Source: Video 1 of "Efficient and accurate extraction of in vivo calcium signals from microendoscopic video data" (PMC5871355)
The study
The authors develop a computational method for separating single-neuron calcium signals from other fluorescence in one-photon microendoscope recordings, and test it on simulated data and on recordings from several mouse brain areas.

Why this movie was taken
It is the example of typical raw data, before any source extraction. Neurons in the dorsal striatum express the calcium indicator GCaMP6f (brighter when calcium rises), delivered by AAV under the synapsin promoter. They are viewed through an implanted 1 mm GRIN lens with a miniature one-photon microscope (475 nm LED) while the mouse moves freely in an open-field arena. Single greyscale panel. Images were acquired at 30 frames per second and downsampled to 10 Hz. The printed clock runs from 0.10 to 299.30; its unit is not printed but is probably seconds. The file repeats many frames. No scale bar; no structures are labelled.

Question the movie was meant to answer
What does a raw microendoscope recording look like, and how does its fluorescence vary across the field and over time?

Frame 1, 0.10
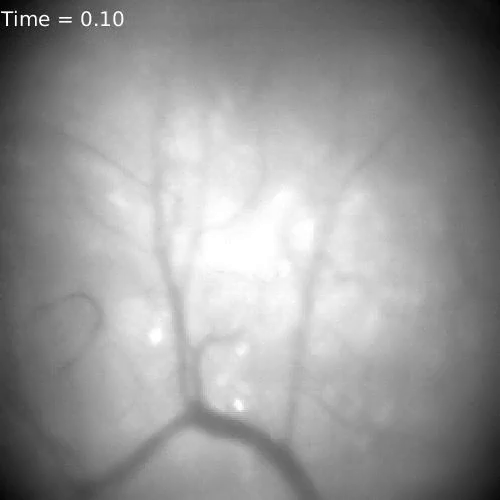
The tissue is dorsal striatum in a freely moving mouse, where most neurons are GABAergic spiny projection neurons, with a minority of interneurons. From other work, projection neurons are mostly silent until convergent cortical and thalamic input, tuned by dopamine, drives them to fire in brief bouts around movement. Firing opens voltage-gated calcium channels, and GCaMP6f binds the incoming calcium and brightens within tens to hundreds of milliseconds, then dims over several hundred as calcium is cleared. The synapsin promoter restricts the indicator to neurons but not to one type, so projection neurons and interneurons could both contribute.

At this moment only a few compact, soma-like spots stand out, one beside a long ascending vessel and others in the pocket next to the large vessel's fork. They are probably neurons with raised calcium, though one frame cannot exclude cells that are simply rich in indicator. Most light is a diffuse glow, saturated centrally, which one-photon excitation collects from neuropil and out-of-focus cells together; its fall-off toward the edge is largely optical. Blood vessels branch through it as dark shadows, because blood carries no GCaMP and haemoglobin absorbs the light. The recording will test which signals fluctuate cell by cell and which rise and fall together.

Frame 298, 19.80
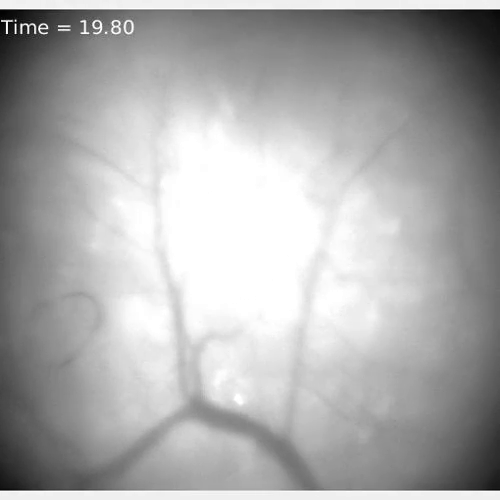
A shared calcium rise seems to lift the striatal signal across the whole field at once. The glow gains about 4–5% by 19.30 and then surges within 0.5 s, saturating most of the area between the two ascending vessels. Unsaturated tissue out to the edge, and even the shadow of the large vessel, brightens by a similar 11–17%. Probably many spiny projection neurons and their dendrites, along with labelled axons, became active together as excitatory input converged, perhaps around a movement, though behaviour is not shown. The vessels stay sharp and in place, which argues against a focus shift. Blood volume is an unlikely main cause at this size and speed: in GFP controls from mouse cortex, apparent changes at locomotion onset were about 1% (PMC12119086). A change in illumination would also brighten everything in proportion, so it is not excluded.

Before this, individual cells acted separately against a modestly fluctuating background. The soma beside the left ascending vessel and the upper one in the fork pocket had dimmed by 3.30, as expected when calcium is cleared. Other spots appeared briefly, one right of the right vessel at 6.50, several near the top at 16.60, and one on the left side of the fork pocket at 18.70. The lowest fork spot persists throughout, so it is probably an indicator-rich cell or one with sustained high calcium.

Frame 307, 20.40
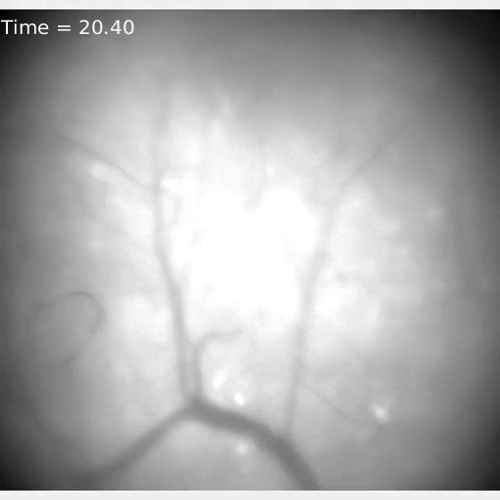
The shared calcium rise is already subsiding while several individual neurons become more active. Within 0.6 s, the saturated glow between the ascending vessels shrinks, exposing patchy tissue and thin vessel shadows. Tissue above and left of the core loses about 1–3%, while the lower right tissue still gains 1–2%, so the decline is not simultaneous everywhere. That pace fits GCaMP6f releasing calcium as pumps and exchangers clear it from neuropil and out-of-focus cells after the common drive weakens.

Against this background, a compact soma-like spot lights up at the end of the fine branch right of the right vessel, and a fainter one just below the large vessel. The left cell in the fork pocket, already active before the surge, stands out again; it lies lower and further left than the upper pocket cell seen at the start. Another spot appears beside the oblique vessel on the left. These are probably neurons firing their own bursts, perhaps spiny projection neurons, though cell type is not resolved. Their local brightening cannot come from a uniform illumination or blood-volume change. Cells under the remaining saturated area cannot be judged.

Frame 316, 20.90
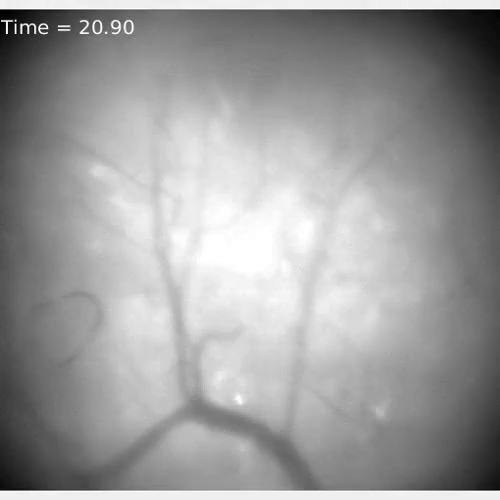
The striatal network keeps coming down from its shared calcium rise, and the neurons that fired during the decline are now clearing calcium too. Within 0.5 s, the saturated area shrinks to a smaller central core, and tissue outside it falls to within about 2% of its level before the surge. This is consistent with pumps and exchangers lowering calcium across neuropil and out-of-focus cells as common input wanes.

The left fork-pocket cell, the one beside the fine right branch and the faint one below the large vessel all fade and lose contrast with their surroundings, so background loss alone does not explain it. Their short rise and fall fits brief firing bursts. The cell beside the left oblique vessel stays distinct, probably because its calcium is still raised, and the lowest fork spot again persists. Compact bright patches left of the right vessel emerge as saturation retreats; they may have been active already, hidden by the glow, so their onset cannot be timed.

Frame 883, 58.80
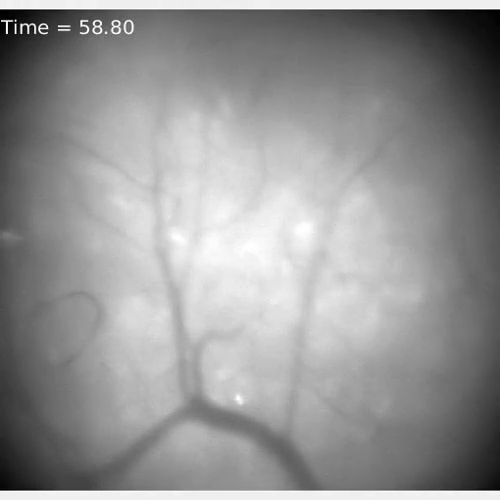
The striatum settles into sparse single-cell activity against a lower shared background, interrupted by brief shared calcium rises. Between large bursts the central glow is weaker and less saturated than before. It swells twice, at about 40.60 and 44.40, by some 5–6% across the field and falls back within about a second each time, probably as common excitatory input briefly drives neuropil and out-of-focus cells.

The cells beside the left oblique vessel and the fine right branch go quiet by 27.30, fitting calcium clearance after a burst. Others then take turns: one far right of the right vessel at 29.40, an upper fork-pocket cell near 33.70, and at 50.20 a strong pair, one near the top and one beside the right vessel's upper bend. Just right of the left ascending vessel, a soma-like signal appears at 46.50 and another at 58.80, at separate sites about one cell apart, so they are probably two close neighbours. The cell at the far left edge is faint at 46.50, bright near 52.40, dims, and is bright again by 58.80, fitting repeated bursts rather than one sustained rise.

The patch beside the right vessel varies but persists, suggesting repeated activity or high indicator content.

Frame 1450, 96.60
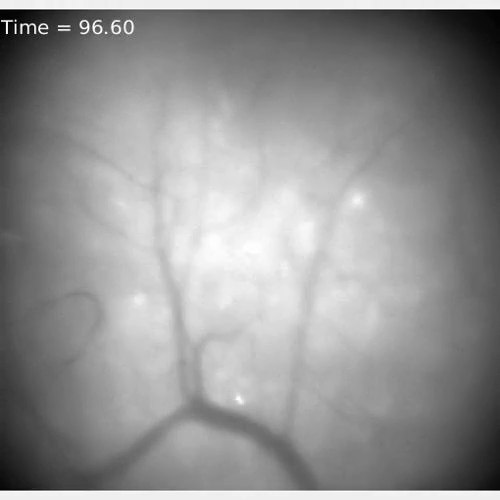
Striatal neurons keep firing in sparse, staggered bouts, while shared calcium rises recur at lower strength than at 19.80. The glow swells by about 5–7% across the field near 70.50 and again near 83.30, fading within 1–2 s. Common excitatory input to neuropil and many cells probably drives these.

The cell at the far left edge and those beside the left ascending vessel are weak by 65.20, consistent with calcium clearance. A neuron near the top stands out at 71.60 and again near 85.90; few do at 78.00, and by 90.20 several scattered cells are active, including one along the upper left vessel and two in the fork pocket. By 96.60 these have faded, while a cell just right of the right vessel's upper bend and another left of the left ascending vessel are bright. The cell near the bend also flashed during both swells, so the same neuron joins shared activity and fires apart from it.

The patch beside the right vessel dims, peaks near 90.20 and dims again without a matching swell, so high indicator content alone cannot explain it; it is probably an active, slightly defocused neuron or a close group. The lowest fork spot barely varies, favouring an indicator-rich cell or autofluorescence over repeated bursts, although saturation could hide changes.

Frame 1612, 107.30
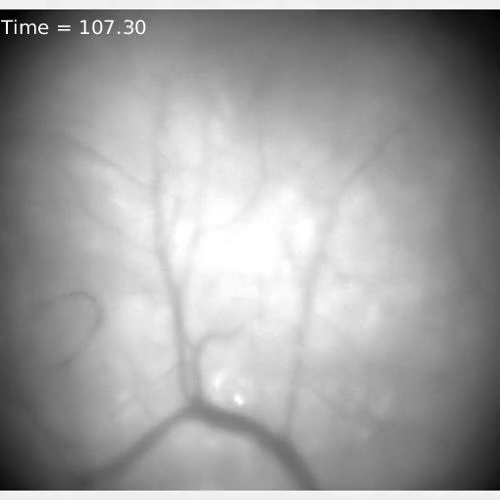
The striatal network shows two further broad calcium rises on top of continuing single-cell bursts. The central glow swells by 102.00, partly recedes by 104.10 and swells again by 107.30, saturating the core and brightening tissue beyond both ascending vessels, though less strongly than at 19.80. Recurrent excitatory input to many neurons and their neuropil probably drives this. Changes in blood volume or illumination remain possible, but the stable, sharp vessels argue against a large focus shift.

Individual neurons keep their own timing. The cell left of the left ascending vessel fades by 98.20 and the one near the right vessel's upper bend by 100.40, before the first swell, as calcium clears. A soma-like signal just right of the left ascending vessel is bright at 98.20 and stands out again at 104.10, between the swells. The left fork-pocket cell brightens only with the second, so the common signal does not simply dictate its firing. The saturated core may hide other active cells.

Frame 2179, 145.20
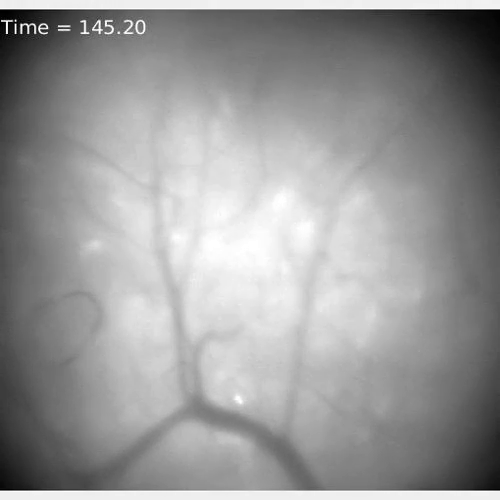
The striatum goes through several broad calcium rises while its overall signal stays raised, and different neurons take turns. The shared glow climbs a little further to a peak near 108.40, peaks again at 120.10 and once more at 134.50, each lasting about 1–2 s. Between peaks it stays somewhat above its earlier level until about 140, then eases by 145.20. Repeated volleys of excitatory input to projection neurons and neuropil probably drive the brief rises, with calcium clearance following. The slow elevation could be more frequent activity or a change in blood volume or illumination, and it does not fit simple bleaching.

Single cells follow their own patterns. A neuron near the top is bright at 113.70, indistinct at the 120.10 peak and bright again from 132.90 into the next swell, so it joins some shared rises and not others. Cells beside the lower right vessel and below the curled fork branch are bright at 113.70 and faded by 120.10. A cell right of the right vessel lights up at 132.90, one beside the loop vessel is strong around 137, and one near the right vessel's upper bend follows at 138.80. By 145.20, a soma-like signal left of the left ascending vessel is bright, and compact spots show where saturation has receded, so their onset is uncertain. The lowest fork spot persists.

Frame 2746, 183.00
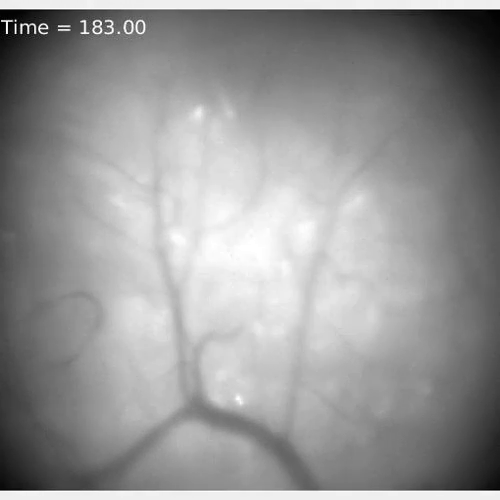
Striatal neurons share a run of broad calcium rises a few seconds apart, among staggered bursts in which several earlier cells are recruited again. The glow swells around 147.80, 150.50–152.60, 159.60, most strongly at 164.40, and again near 170 and 175.60, each time receding within about 1–2 s. Common excitatory input probably drives neuropil and many cells together, and the vessels stay in place throughout. In between, few cells stand out, as at 158.00. By 151.60 the cells on either side of the left ascending vessel have faded as calcium clears.

The left of two neurons near the top is bright during the 164.40 rise, indistinct at 170.80 and 176.60, then bright again at 183.00 without a comparable surge, so it can join shared activity or fire apart from it. The cell left of the left ascending vessel returns at 170.80, and the one to its right at 183.00, each at its former site, which favours repeated bursts by the same neurons. The left fork-pocket cell is bright at 164.40, whereas at 176.60 it is an upper pocket cell that shows, so two neighbours take turns rather than one firing on. The lowest fork spot persists.

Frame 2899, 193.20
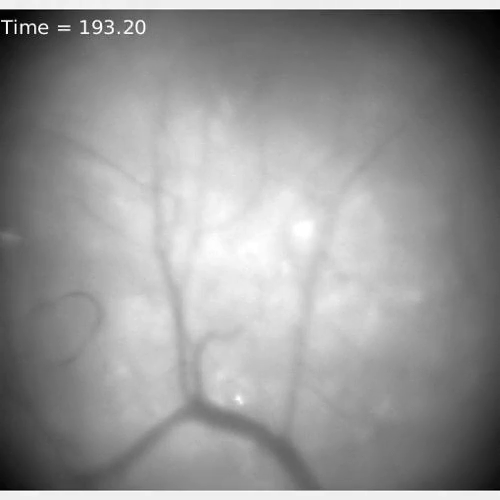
The striatal network continues to swing through brief shared calcium rises every few seconds. The central glow rises between 184.60 and 185.70, falls by 186.80, peaks at 188.40–188.90, then recedes, with a weaker rebound at 191.60. Repeated volleys of common excitatory input, each followed by calcium clearance, probably drive this; blood-volume or illumination changes remain possible.

Neurons join selectively. The top cell and the one just right of the left ascending vessel fade by 184.60, as the first swell arrives. The upper fork-pocket cell brightens with the first two swells but not the rebound, and a cluster far right of the right vessel is bright mainly in the first. The patch beside the right vessel rises with the swells yet stays bright and compact at 193.20 when the glow is low, supporting local activity. The far-left-edge cell also brightens by then, at its former site, probably firing again.

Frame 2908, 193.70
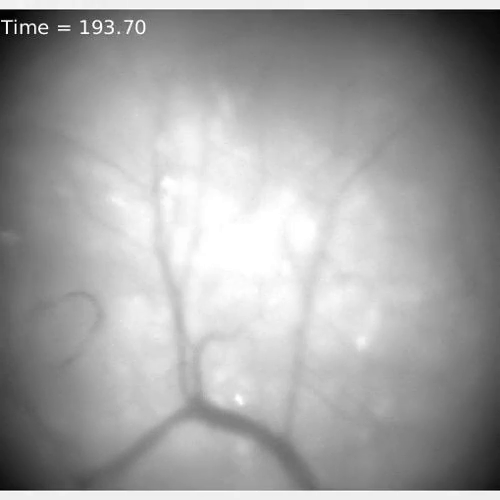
The striatal network launches another shared calcium rise within 0.5 s, and several neurons fire with it. The central glow goes from patchy to saturated between the ascending vessels, fast enough for calcium entering many cells and their neuropil after a common excitatory volley and being reported by GCaMP6f. The gain is a similar 7–10% throughout the unsaturated tissue, including the lower and far right areas, so its larger appearance near the core mostly follows the brighter tissue there. A uniform illumination change would look much the same, and only the local cell signals speak against it here. The large vessels hold their place, although the oblique left vessel loses contrast, probably because light from out-of-focus neurons fills in its shadow.

Compact signals emerge on both sides of the left ascending vessel, near sites active before, and well above the fine right branch, probably as neurons begin bursts. The far-left-edge cell instead dims, fitting calcium clearance, so recruitment remains selective. The lowest fork spot barely changes; cells under the saturated core cannot be judged.

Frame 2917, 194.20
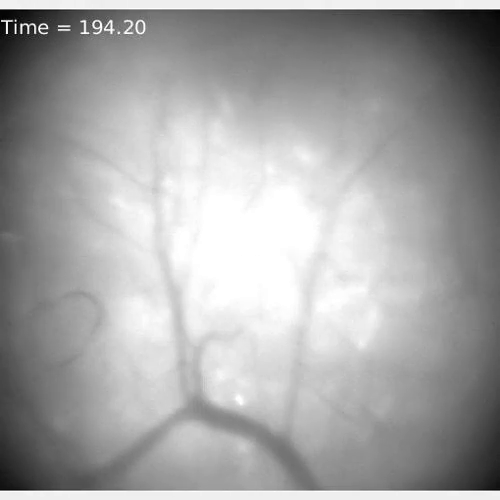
The shared calcium rise is still building, but its growth has moved. The saturated core spreads down and to the right until it merges with the patch beside the right vessel, and tissue beyond that vessel brightens, as does a smaller area low beside the left vessel. Around the upper left vessel, the compact cluster just to its right loses contrast and the oblique vessel's shadow sharpens again, so calcium there is probably already being cleared. Such uneven timing suggests that excitatory input reaches local groups of neurons and neuropil at slightly different moments. A uniform illumination change would not produce it, though local blood-volume changes could contribute.

Two soma-like spots emerge above the core, toward the upper bend of the right vessel, within 0.5 (probably seconds), most likely neurons starting bursts. The cell left of the left vessel stays bright, and the far-left-edge cell fades further. The cell above the fine right branch now stands out less because its surroundings have brightened, so it need not have stopped firing.

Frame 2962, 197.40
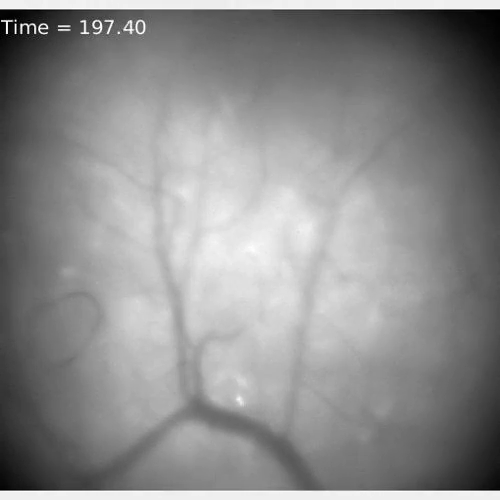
The striatal network drops out of its shared calcium rise, quickly at first and then slowly, while a few neurons fire in turn. Most of the central saturation is gone by 195.30 and the glow then ebbs gradually, as expected if the common drive stops and pumps and exchangers clear calcium from neuropil and out-of-focus cells. The two cells above the core and the one above the fine right branch fade during the fast fall, so their bursts were brief.

Two soma-like cells beside the fine right branch, one above and one below its end, are bright together by 195.30 and weaken afterward, and the left fork-pocket cell is bright with them. By 196.90 it has given way to the right fork-pocket cell, just above the lowest spot, and a cell just right of the upper left ascending vessel has brightened; both have lost about half their contrast 0.5 s later. By 197.40 a cell above the left loop vessel appears. Such staggered firing against a falling glow probably reflects selective input to individual neurons. The patch beside the right vessel outlasts the surge, dimming slowly, while a compact spot in the core stands out with its onset hidden by saturation.

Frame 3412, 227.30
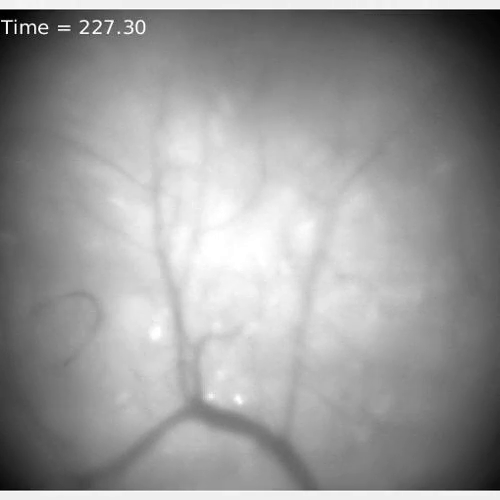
Striatal neurons keep firing in turn while the shared calcium signal swells several times, and the clearest local burst comes just before the largest swell. The patch beside the right vessel flares into a compact, rounded signal from about 201.70 to 203.80, when the surrounding glow is low, and is already fading as the field brightens. This dissociation strengthens the case for a repeatedly active neuron, or a tight group, rather than background light; its breadth may reflect defocus. It flares again at 222.50, near a small swell, and weakens by 227.30 as the glow rises.

The glow jumps by nearly 10% across the field at 204.90, more in the lower right than the upper left, and is back down by 205.40. Smaller rises follow near 212.40, 216, 222 and 227.30, probably from renewed common excitatory input; the unequal gain across the field is hard to explain by illumination alone.

Single cells come and go: the left fork-pocket cell around 199, the left top cell at 205.40, one above the core at 207.60, one beyond the right vessel's bend at 212.40, and one right of the lower right vessel at 222.50. By 227.30 a soma-like cell low on the left ascending vessel is strongly bright, and another lights up in the fork corner, probably as new bursts bring in calcium. The lowest fork spot persists.

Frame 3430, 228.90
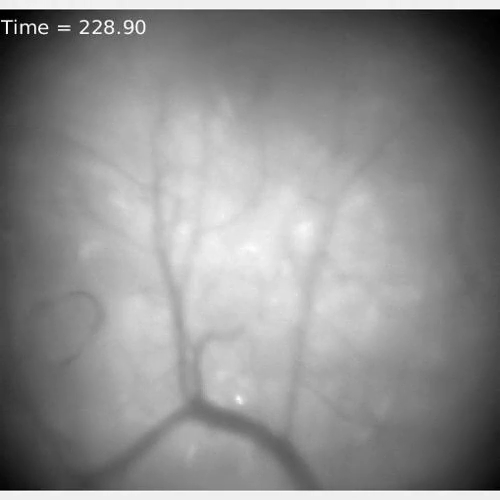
The shared calcium rise holds briefly and then subsides, while individual striatal neurons finish or begin bursts on their own schedules. The central glow is still saturated at 227.80, shrinks sharply by 228.40 and falls further by 228.90, as expected when common excitatory input wanes and neuropil and out-of-focus cells clear calcium.

The cell low on the left ascending vessel and the fork-corner cell have lost about half their contrast or more by 227.80 and are gone by 228.40, starting ahead of the main drop in glow. Decay over several hundred milliseconds fits GCaMP6f after a short burst. Meanwhile a neuron below the large vessel lights up at 227.80 and halves by 228.40, remaining faintly visible at 228.90. The patch beside the right vessel brightens slightly at 227.80 before dimming, a change too small to separate from the glow.

As the glow falls, soma-like signals appear just right of the left ascending vessel, one high on it at 228.40 and one lower down at 228.90. The cell left of that vessel, above and right of the loop, also shows by 228.90, probably firing again. A compact core spot is unmasked, its onset unknown.

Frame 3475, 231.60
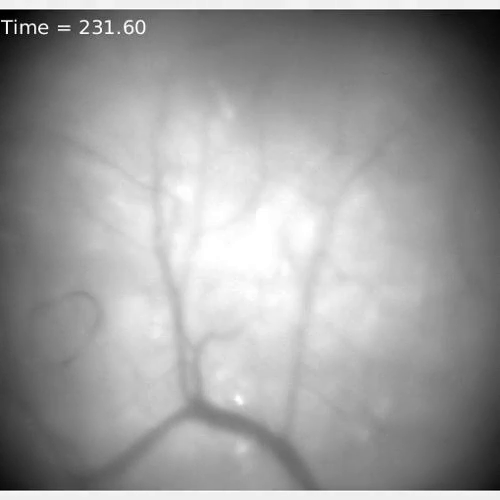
The striatal network builds two shared calcium rises in quick succession, a small one and then a stronger one. The diffuse glow stays low at 229.40, swells at 230.00, eases at 230.50 to 231.00, then saturates the core by 231.60. Two separate volleys of common excitatory input, the second larger or more synchronous, would probably produce this pattern in neuropil and many cells, although illumination changes remain possible.

Individual neurons enter at different moments. The cell left of the left ascending vessel fades early, as calcium clears. A soma just left of the lower left ascending vessel flares at 231.00, before the second rise, and has largely dimmed by 231.60 while its surroundings brighten, which fits a brief burst. It lies at the site active at 227.30, so it is probably the same neuron firing again. By 231.60, other soma-like signals emerge beside the upper left vessel, near the top and below the large vessel, probably as new bursts begin. The core spot is lost in saturation, so its activity can no longer be judged.

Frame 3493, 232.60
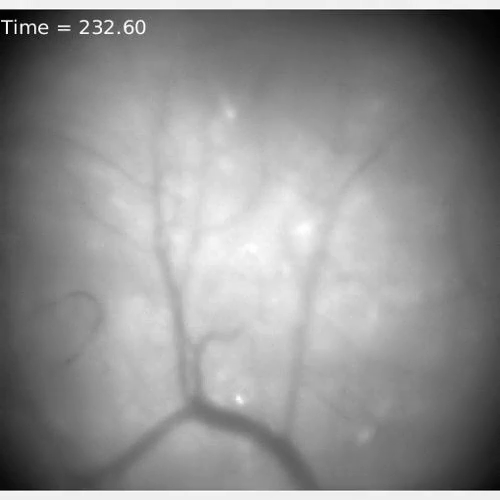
The striatal network lets its shared calcium rise collapse within 1 (probably seconds), while a few neurons keep or raise their own calcium. Central saturation has shrunk markedly by 232.10 and is nearly gone by 232.60, as expected if a brief common volley ends and neuropil and out-of-focus cells clear calcium.

The soma-like signals beside the upper left vessel, low on the left vessel and below the large vessel fade during this fall, fitting short bursts. The top cell instead sharpens by 232.10 and stays distinct, and a neuron beside the fine right branch, at or near a site active before, flares by 232.10 and then dims slightly. Both probably fire on their own input as common drive wanes. A signal just right of the left ascending vessel stands out at 232.10 and weakens again.

The patch beside the right vessel narrows to a compact peak that outlasts the glow, supporting local activity. The core spot is unmasked again, its onset unknown.

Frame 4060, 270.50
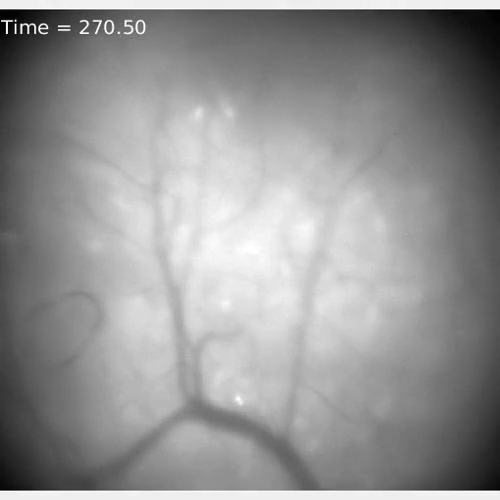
Striatal neurons return to staggered bursts among several shared calcium rises, and several fire again from earlier sites. The central glow rises modestly around 243–246.50, jumps by about 9% across the field at 249.20, and swells again at 259.30 and 263–263.60, each time falling within about a second; it is low at 251.80 and 264.60 and partly recovered by 270.50. Common excitatory input to neuropil and many cells probably comes and goes in these brief volleys.

A soma-like cell above the curled fork branch is bright at 239.00, gone at 245.40 and bright at the same site by 270.50. The cell just below the end of the fine right branch is dark by 239.00 and bright in place again at 264.60, alongside one near the loop vessel. Each recurrence probably reflects separate bursts by one neuron. By 270.50 two neighbouring cells stand out near the top.

The patch beside the right vessel flares at about 247.60–248.10 and 268.40, both between shared rises, which again points to local activity. It also looks prominent at 251.80 and 264.60, but there mainly because the glow around it is low. The core spot reappears whenever glow is low, suggesting sustained calcium or high indicator content.

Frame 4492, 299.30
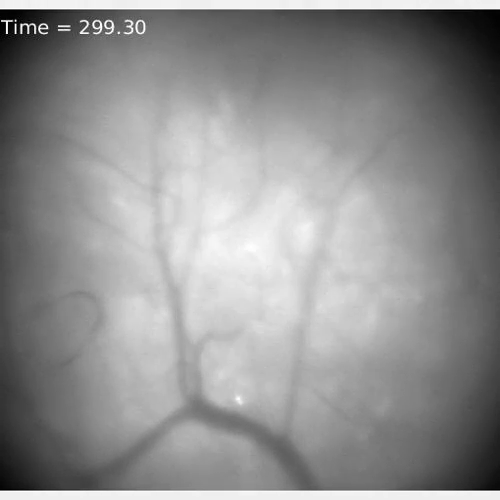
Striatal neurons spend this last stretch in staggered bursts and continued brief shared calcium rises, and by 299.30 few stand out. The glow surges at 273.20 and 296.60, with smaller swells near 281 and 291, and each falls within 1–2 s, probably as common excitatory input to neuropil and many cells stops and calcium clears. The 273.20 rise is locally strongest around the right vessel's upper bend, where one soma-like cell at the bend and another just right of the vessel light up with it. At rest between swells the glow is low.

The two top cells and the cell above the curled branch fade by 275.30, as calcium clears. The top pair then returns separately, the left at 284.90 and the right around 290–294.50, strongest near 293, supporting two neurons with independent input. A broad, rounded signal flares in the upper core at 275.30 and is gone by 280.10, when the patch beside the right vessel peaks just ahead of a swell; their breadth suggests defocused neurons or tight groups. Right of that vessel, signals at 275.30, 280.10 and 294.50 occupy clearly different sites, probably separate cells taking turns.

The lowest fork spot never clearly varies, again favouring high indicator content or autofluorescence over bursts. Thus raw fluorescence mixes brief local events with larger, field-wide rises that last about a second and can mask them.

